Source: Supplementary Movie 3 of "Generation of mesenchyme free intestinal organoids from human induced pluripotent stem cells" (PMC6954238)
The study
The authors differentiate human iPSCs into intestinal organoids in serum-free medium and Matrigel, and test whether the organoids can be used to study the function of CFTR, the channel mutated in cystic fibrosis.

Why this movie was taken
It is one of six time lapses comparing control, ΔF508 and ΔF508-corrected organoids, each with forskolin or DMSO. Here the organoids come from a ΔF508 patient line gene-edited to correct one allele, treated with forskolin (raises cAMP, which activates CFTR). Single panel, greyscale light microscopy; no fluorescent marker is described. About day 30 of differentiation. The printed clock runs from 0:00:00 to 18:35:00 (h:min:s), about 5 min per frame by that clock, although the methods state 2.5 min. Scale bar 250 µm.

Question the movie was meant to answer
What, if anything, happens to these organoids over about 19 h with forskolin, and when?

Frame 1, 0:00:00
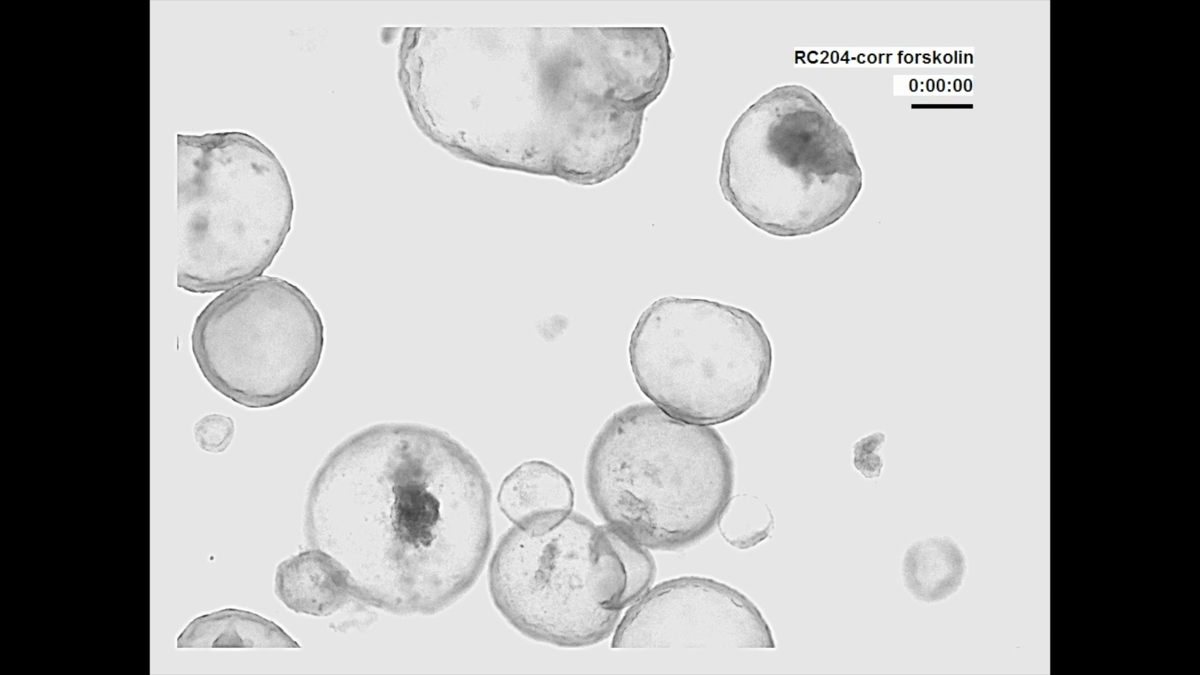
Each organoid is a closed sac of human intestinal epithelium surrounding a fluid-filled lumen and embedded in Matrigel. The cells normally face their apical side inward, and tight junctions seal them so the sac can hold fluid. Forskolin activates adenylyl cyclase, cAMP rises, and PKA phosphorylates CFTR in the apical membrane. In other intestinal organoids, chloride and bicarbonate then leave through CFTR into the lumen, sodium and water follow, and the sac inflates. ΔF508 CFTR misfolds and mostly never reaches the membrane, so swelling here would suggest that the single corrected allele supplies working channels. The DMSO and uncorrected movies are needed to make that attribution.

At clock zero the organoids are already cysts: thin, smooth walls enclose wide, clear lumens, and most sacs are round, as expected of an epithelium holding fluid under some pressure. They probably secreted this fluid before the recording. In rectal organoids from patients, a wide lumen at rest is itself a sign of CFTR function, while untreated CF organoids keep small lumens [PMC10572896], but a full start may leave less room for further swelling. Hollow sacs run from about 170 µm across to about 750 µm, and the lobed organoid exceeds 1 mm, perhaps by fusion or uneven growth. Several lumens hold dense clumps, probably shed dead cells and mucus. One frame cannot show whether forskolin has begun to act, so these outlines serve as the baseline.

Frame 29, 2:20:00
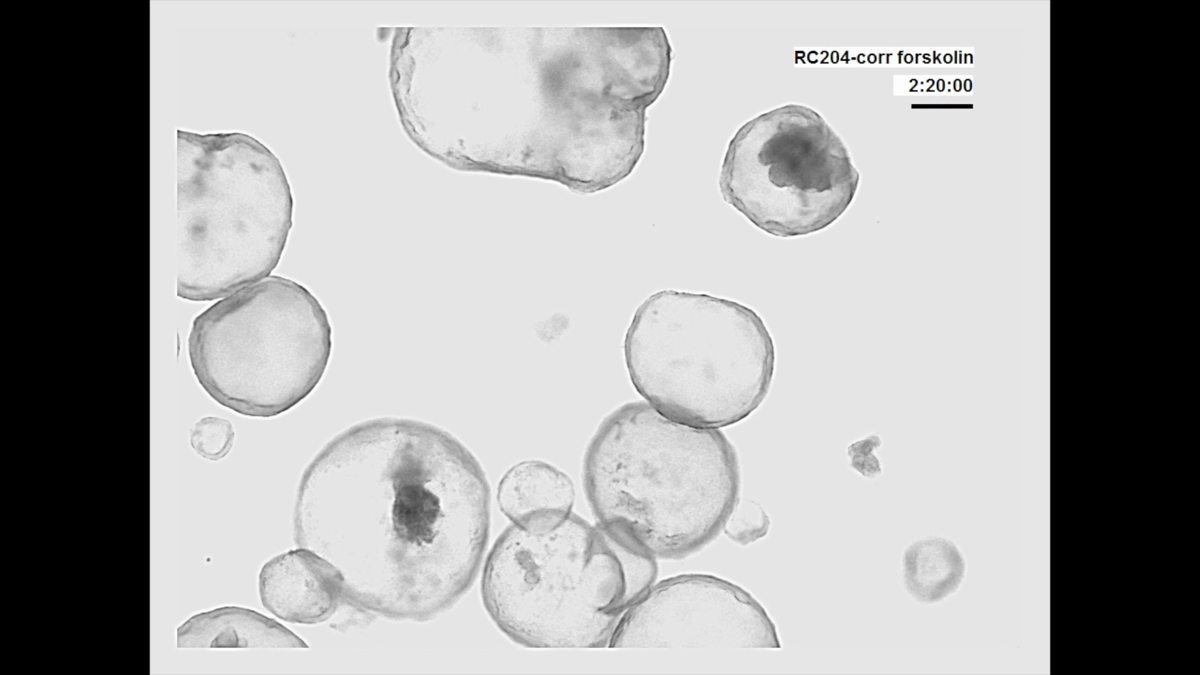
Most of the larger organoids are taking up fluid into their lumens, slowly and without a clear jump. Intact round sacs widen by roughly 4 to 7% over 2 h 20 min, or about 12 to 22% in volume if they stay spherical, and the growth is already measurable within the first hour. This fits CFTR-driven chloride and water secretion stretching an epithelium that was already distended. With no lag or step in the outlines, filling that began before the drug would look the same, so the vehicle movies matter.

The response is uneven, and not by size. The small cyst attached to the large one widens by about 15% and another small cyst by about 9%, while a small cyst at the far edge and a solid clump barely change. The organoid with the dense clump against its wall does the opposite: it holds its size for about 45 min, then its outer wall draws inward steadily as the clump spreads across a shrinking lumen, and it loses about a fifth of its volume by 2:20. This sac is losing fluid faster than it secretes it, probably through a leak in its damaged-looking side, although wall contraction is possible. A small pale cyst beside the central pair also shrinks gradually, by about 16% in width, but still has a lumen. Net swelling therefore seems to need an intact seal as well as working channels.

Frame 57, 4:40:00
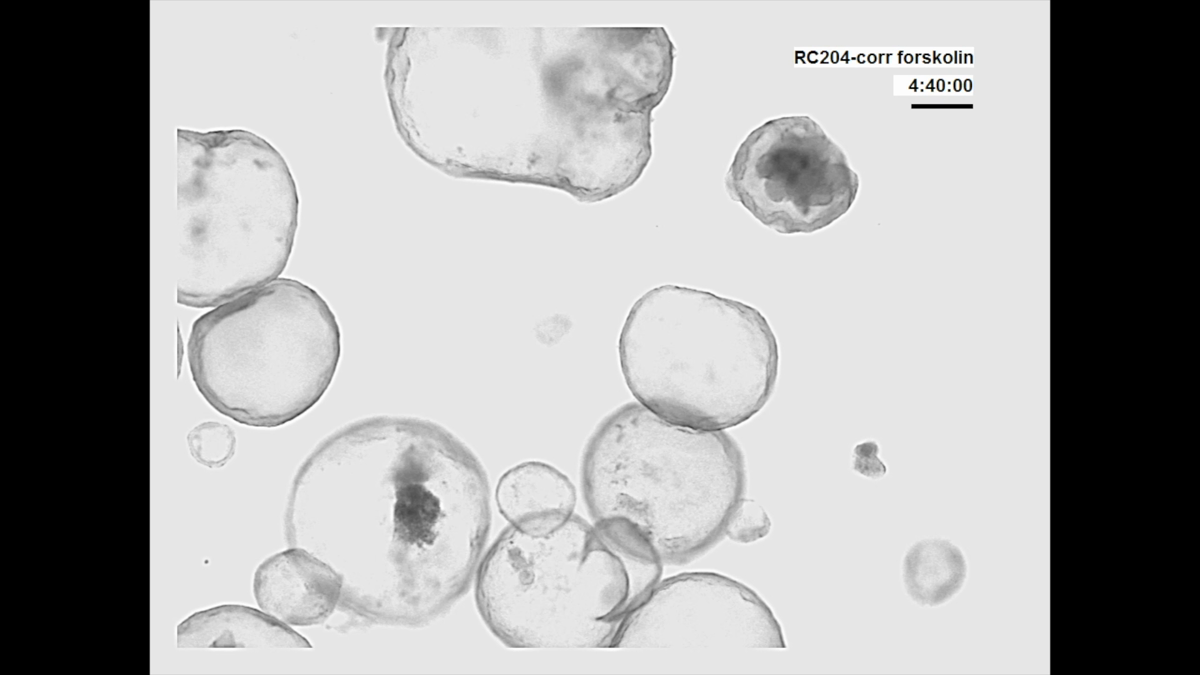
The intact organoids keep filling at a modest, fairly steady pace, with no burst and no plateau yet. Most round sacs widen by another 3 to 7% or so, roughly 9 to 22% in volume if spherical; the left sac gains rather more, and the lobed organoid also bulges outward. Their walls stay smooth and thin, as expected if secretion outpaces absorption and leak while the epithelium stretches. Primary intestinal organoids are often scored for forskolin swelling within an hour [PMC10572896]; this slower filling is compatible with CFTR activity but also with basal secretion or tissue growth. The small cysts that were growing continue to do so, and a small pale clump in the open central area also spreads slightly.

The leaky-looking organoid shrinks until about 3:55, by then having lost roughly 45% of its starting volume, and its slackened wall thickens and buckles around the clump. The loss then reverses: by 4:40 it has regained about 10% of its minimum volume, and a little clear lumen has reopened beside the clump. The epithelium has probably resealed while secretion continued, which suggests a temporary loss of fluid rather than irreversible collapse. The pale cyst beside the central pair pauses in its shrinkage and keeps a small lumen.

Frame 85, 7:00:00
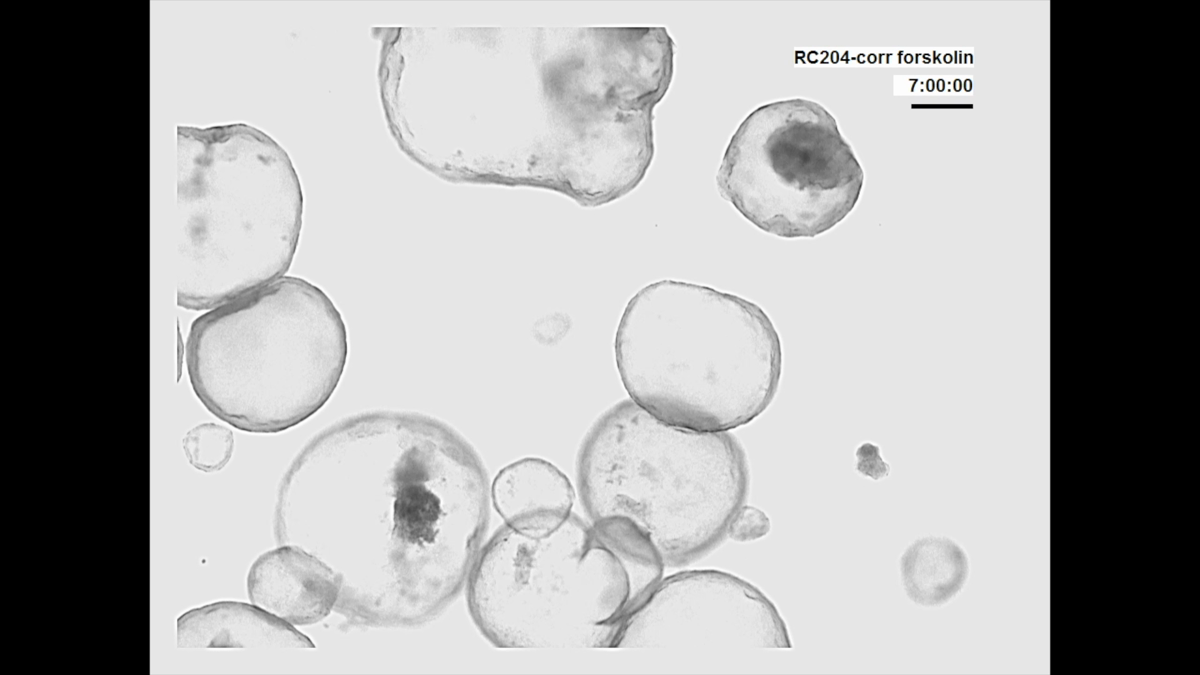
The organoid that had lost fluid is now clearly reinflating. Its diameter grows by about 15% in 2 h 20 min, about 50% in volume if near-spherical, proportionally faster than its intact neighbours. This amounts to roughly 15 nL per hour, between the rates of the upper central sac (about 9 nL per hour) and of the large cyst (about 20), so its refilling needs no unusual secretory burst. A clear lumen opens progressively on the side away from the clump, which retreats into a more compact mass against the wall, while the buckled epithelium smooths and thins. The simplest reading is that the cells resealed the leak and that continuing ion and water secretion refilled a slack sac. The collapse therefore did not abolish secretion, though this alone does not show that CFTR drives it.

The intact sacs still fill without a plateau, most widening by about 4 to 6%, or 13 to 20% in volume, so secretion still exceeds absorption and leak 7 h in. The pale cyst beside the central pair goes the other way: its outline shrinks again and its clear lumen closes, leaving a small compact body. In the open central area, the small pale clump begins to clear at its centre, which may be a lumen opening or an existing one coming into view.

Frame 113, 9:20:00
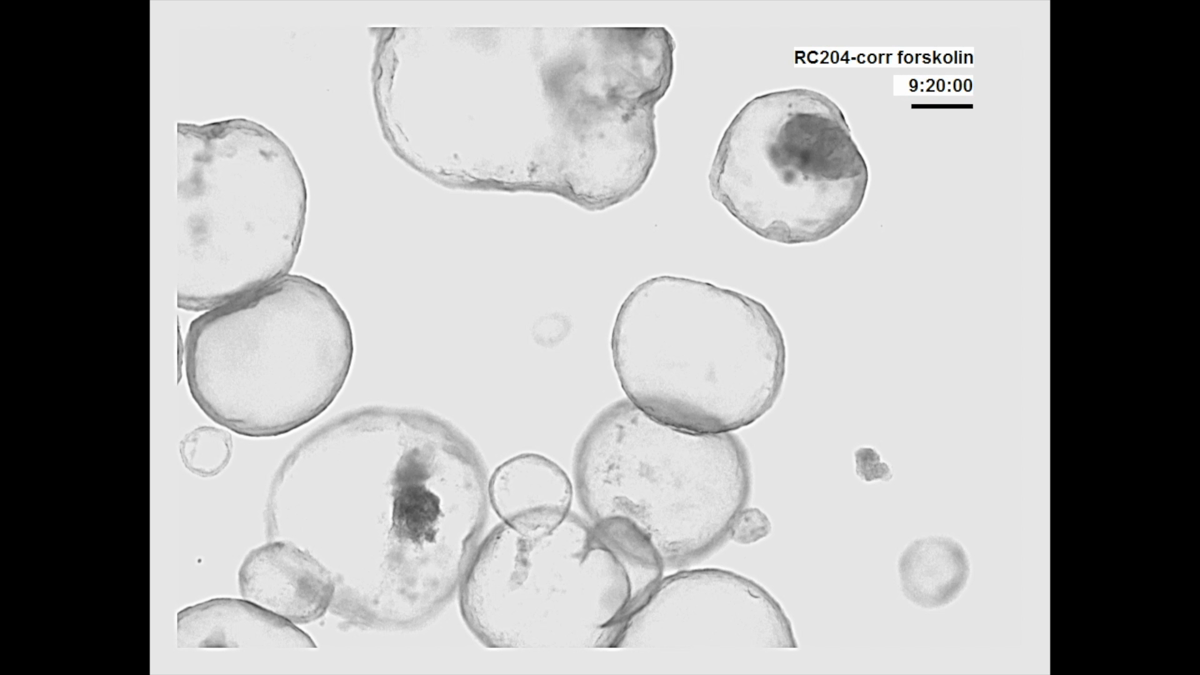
The resealed organoid keeps refilling at an unchanged absolute pace. Its sac widens by roughly 11%, or about 36% in volume if near-spherical, less in proportion than before, but the fluid added, about 16 nL per hour, is the same. The smaller percentage therefore comes from a larger starting volume, not from a failing pump or a wall that has begun to resist. The wall is now smoother, and clear fluid surrounds more of the clump. Around 8:00 small round masses become distinct along the clump's inner edge, probably shed cells or mucus loosening as the lumen expands.

Intact sacs add about 4 to 5% in width, or 11 to 17% in volume, and the same geometry applies: the upper central sac still gains about 9 nL per hour and the large cyst a little over 20, as in the previous interval. Net secretion is thus steady about 9 h in, which gives no sign of a waning cAMP signal or of growing back-leak. The small pale clump in the open central area now looks like a ring around a clear centre. The shrunken pale cyst beside the central pair and a small solid clump without a visible lumen do not enlarge, which argues against a magnification artefact.

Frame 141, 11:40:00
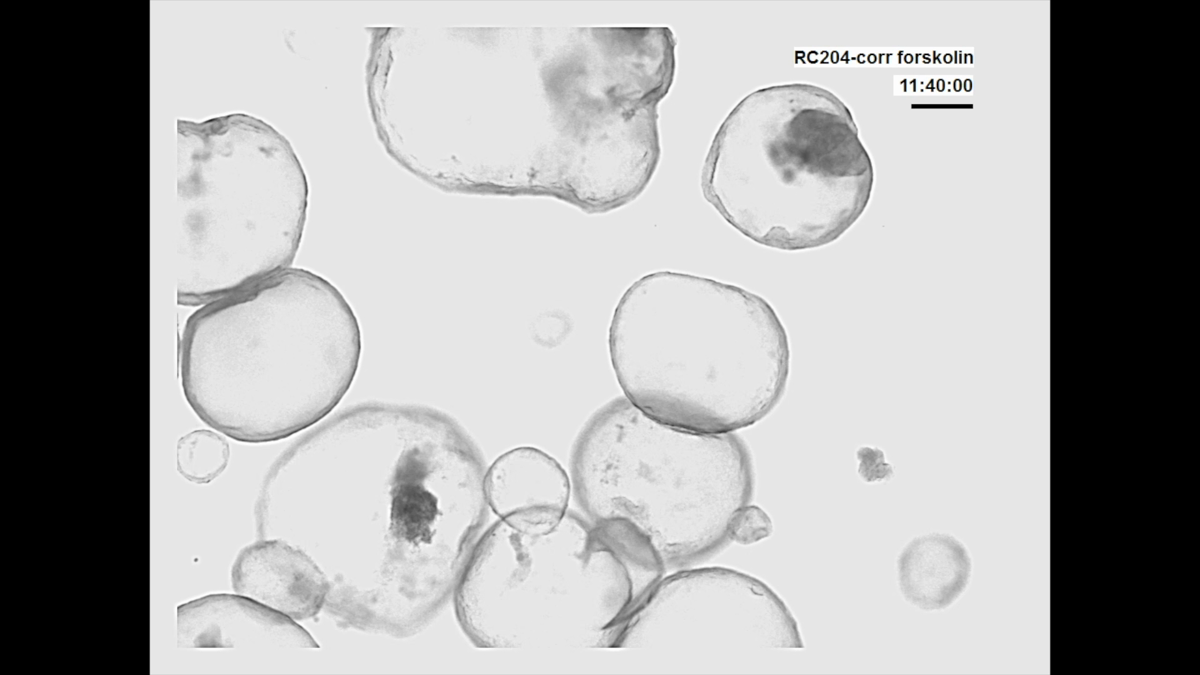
The organoids are still gaining fluid, at different rates, with no plateau nearly 12 h in. The resealed organoid widens by about 8% (roughly 27% in volume if near-spherical), which is again about 16 nL per hour. Its clump stays compact against the wall and no new collapse appears, so the repaired seal is holding as the wall tightens.

The smooth round sac at the left edge widens by a similar 7 to 8%, and the large cyst with the central clump by about 4%, close to its previous absolute rate. Both members of the central pair gain only about 2 to 3%, an absolute rate about a third lower than before. A slowdown confined to the touching pair argues against one shared cause such as fading forskolin; mutual compression, leak or wall stiffness could explain it. The expanding sacs also displace their neighbours: the left sac pushes its flattened contact toward the organoid above, and a small attached cyst shifts outward without enlarging. The faint ring in the open central area continues to widen and round up. Whether CFTR drives this continued filling cannot be judged from this movie alone.

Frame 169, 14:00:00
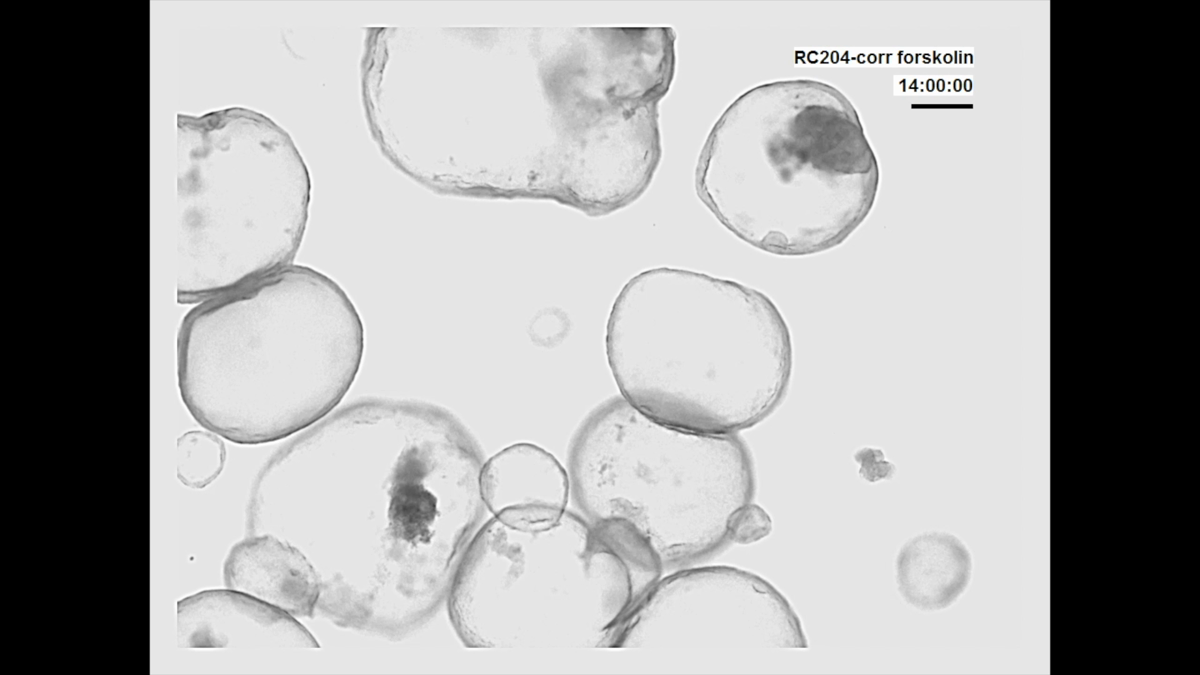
The organoids still secrete fluid faster than they lose it 14 h in, and there is no plateau. The resealed sac widens by roughly 6% (about 20% in volume if near-spherical), still about 15 nL per hour, and shows no new collapse. Its clump stays fixed to the wall, so the clump may be attached to or embedded in the epithelium. By contrast, the strand of debris in the lower central sac bends and drifts toward the wall, mostly between about 12:20 and 13:00, while that sac keeps its volume, so this material is probably loose in the lumen.

The central pair resumes its earlier rate, the upper sac gaining about 9 nL per hour, so its dip was temporary and does not point to a waning signal. Space is now the visible constraint: the left sac and the large cyst press against each other and flatten where they meet, so the left sac stops extending in that direction and bulges elsewhere. Its modest 4% gain in width cannot be read as weaker secretion, because its far side also reaches the edge of view. The large cyst pushes its small neighbour outward without inflating it, and the shrunken pale cyst beside the central pair remains without a clear lumen.

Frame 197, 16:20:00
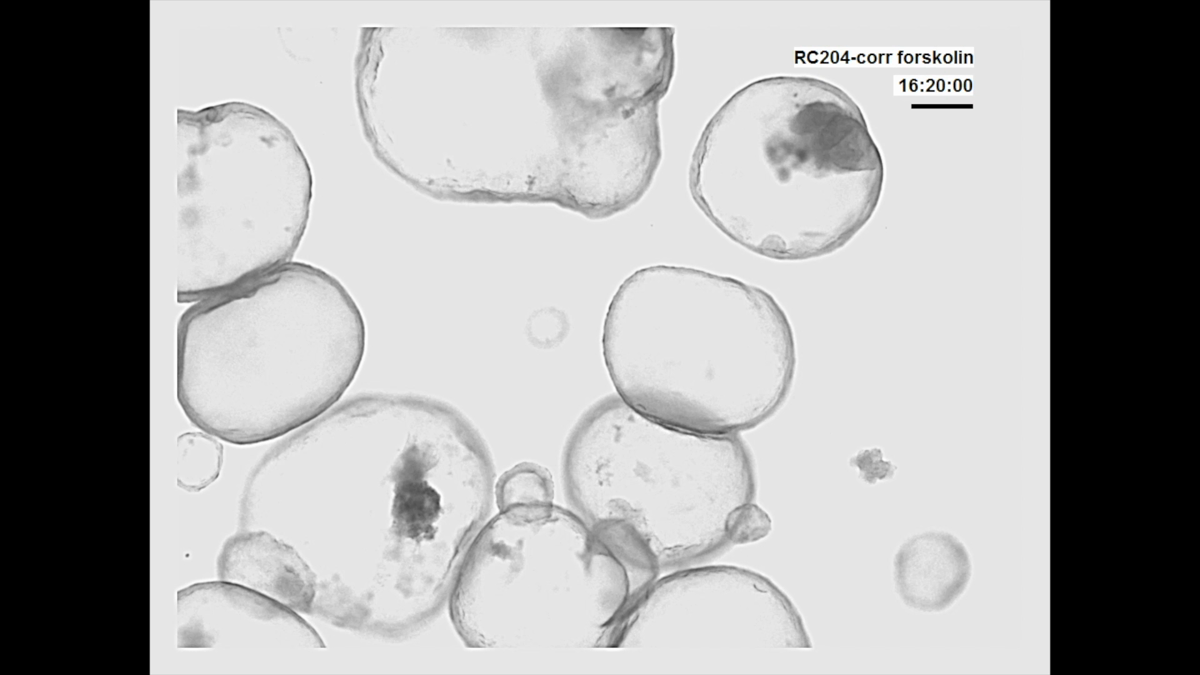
The small cyst wedged between the large cyst and the lower sac abruptly loses its fluid, while its larger neighbours keep filling. After about 14 h of slow growth it holds its size until about 14:25, shrinks mostly by 15:10, then its outline nearly stabilises at about two thirds of its former width (roughly 70% less volume if spherical) while the lumen narrows a little more. Its stretched wall recoils into a thicker ring, as expected when cells relax and become taller. A breach in the seal is the likeliest cause, since stopping secretion alone would probably drain it more slowly. Pressure from its expanding neighbours may have contributed. The smaller lumen persists, so the breach may have closed, but it has not visibly refilled by 16:20.

The earlier resealed sac widens by about 5% (16 to 17% in volume if near-spherical), which is still about 15 nL per hour and unchanged since it began to refill. The large cyst and upper central sac gain about 4% in width, again at their earlier absolute rates, whereas the left sac can no longer be sized because part of it lies out of view. Net secretion therefore continues past 16 h, and one sudden local collapse among steadily filling sacs argues for an individual barrier failure, not a shared loss of secretory drive.

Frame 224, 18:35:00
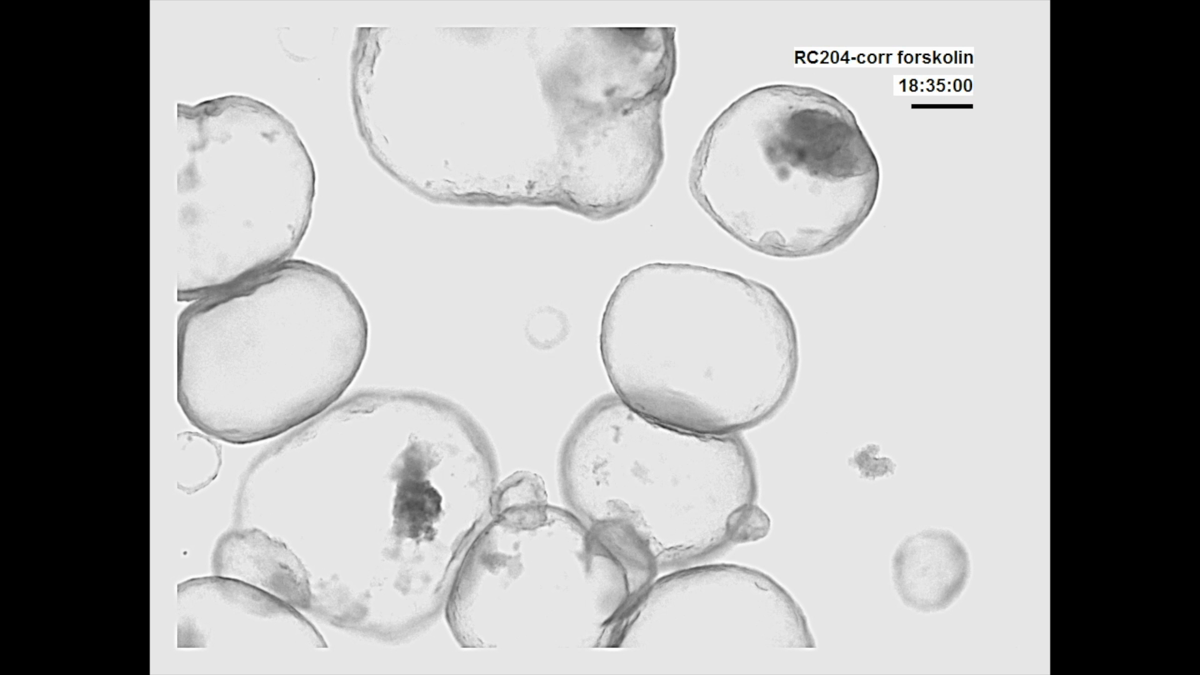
The organoid that leaked and refilled earlier starts losing fluid again. Its growth weakens after 16:20, it peaks at about 17:20, drops at 17:30 and then keeps shrinking, fastest in the last 20 min. From its peak it loses about 3% in width and 6% in height, or roughly 15% in volume. Its wall slackens and thickens next to the clump. The likeliest cause is a renewed leak under tension, so the earlier repair did not last. Hydra spheroids inflate until the tissue ruptures and then inflate again, and inflation-deflation events are also described in blastocysts and organoids [PMC8664257], though wall contraction remains possible here.

The small wedged cyst also gives way further: from about 17:00 its wall facing the central pair buckles into the lumen, and from about 18:00 its opposite side sags toward the large cyst, so its breach probably had not fully sealed.

The large cyst and upper central sac still widen by about 2 to 3%, close to their earlier absolute rates. Over 18.5 h, the intact organoids therefore fill from the first hour at a nearly constant volume rate, without a plateau, and a few lose fluid one at a time. This fits working corrected CFTR but does not establish it: in the matching DMSO movie the few corrected organoids show no net expansion, yet vehicle-treated organoids of the healthy control line swell strongly without forskolin.

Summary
Each organoid is a sealed epithelial sac whose lumen volume reflects secretion minus absorption and leak. Forskolin raises cAMP, which is known to open CFTR; chloride, sodium and water then move into the lumen. These organoids are already distended at 0:00, so they secreted fluid beforehand. Intact sacs enlarge from the first hour to 18:35 without a plateau. Their percentage growth tapers, but if near-spherical they add fluid at a nearly constant rate, about 6 to 9 nL per hour in the upper central sac and about 20 in the large cyst. Both gain roughly 40% in diameter, about 2.8-fold in volume.

Individual sacs interrupt this filling, probably when their barrier fails. The organoid with the wall-attached clump loses about 45% of its volume by 3:55, refills steadily at about 15 nL per hour to more than twice its starting volume, then loses about 15% from about 17:30. The pale cyst beside the central pair shrinks in steps, loses its lumen between 4:40 and 7:00 and does not regain it. The wedged cyst loses most of its fluid between 14:25 and 15:10, then buckles further after about 17:00. Expanding neighbours press together, flatten at their contacts and displace smaller cysts.

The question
The organoids swell slowly throughout the recording, and a few lose fluid locally. The movie answers what happens and when clearly: frames from 0:00 to 2:20 show the onset, 4:40 to 18:35 the continued, steady filling, and 3:55, 15:10 and 17:30 onward the exceptions. It answers only partly whether swelling reflects forskolin acting on corrected CFTR, because there is no pre-drug period and no step that marks the drug taking effect. The companion movies support the attribution but do not settle it. Uncorrected organoids in forskolin remain mostly compact and inflate no large lumens, in line with other iPSC intestinal organoids, where corrected but not CF lines swell with forskolin [PMC8699884]. Corrected organoids in DMSO show no net expansion; one gains a clear lumen for about 6 h and then loses it. However, those few organoids start folded and dense, unlike the open cysts here, and healthy control organoids in DMSO swell strongly over the same period. Swelling over 19 h therefore need not require forskolin. Matched starting shapes and a CFTR inhibitor would be needed.

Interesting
First, one organoid drains, refills and begins to drain again. This could be a tension-triggered leak and repair cycle; I am confident of the volume changes, only moderately of the mechanism. Its constant refilling rate suggests that secretion was little affected by wall stretch until the second loss. Luminal dextran and ZO-1 imaging could reveal leaks, and myosin inhibition could test contraction.

Second, the small clump in the open central area becomes a clear ring between about 4:40 and 9:20, and its outline grows to about 2.4 times its starting area by 18:35. It may be opening or reopening a lumen, so secretion might also inflate compact tissue. Confidence is moderate, because it lies out of focus and an existing lumen could have come into view. Confocal stacks with apical markers would decide.

Third, the upper central sac bulges into its lower neighbour, whose outline becomes indented. Unequal luminal pressure or wall stiffness could cause this, and crowding might promote leaks such as the wedged cyst's collapse. Confidence is low, since overlap in depth can look similar. Pressure probes, 3D imaging and comparison of isolated with touching organoids would test it.

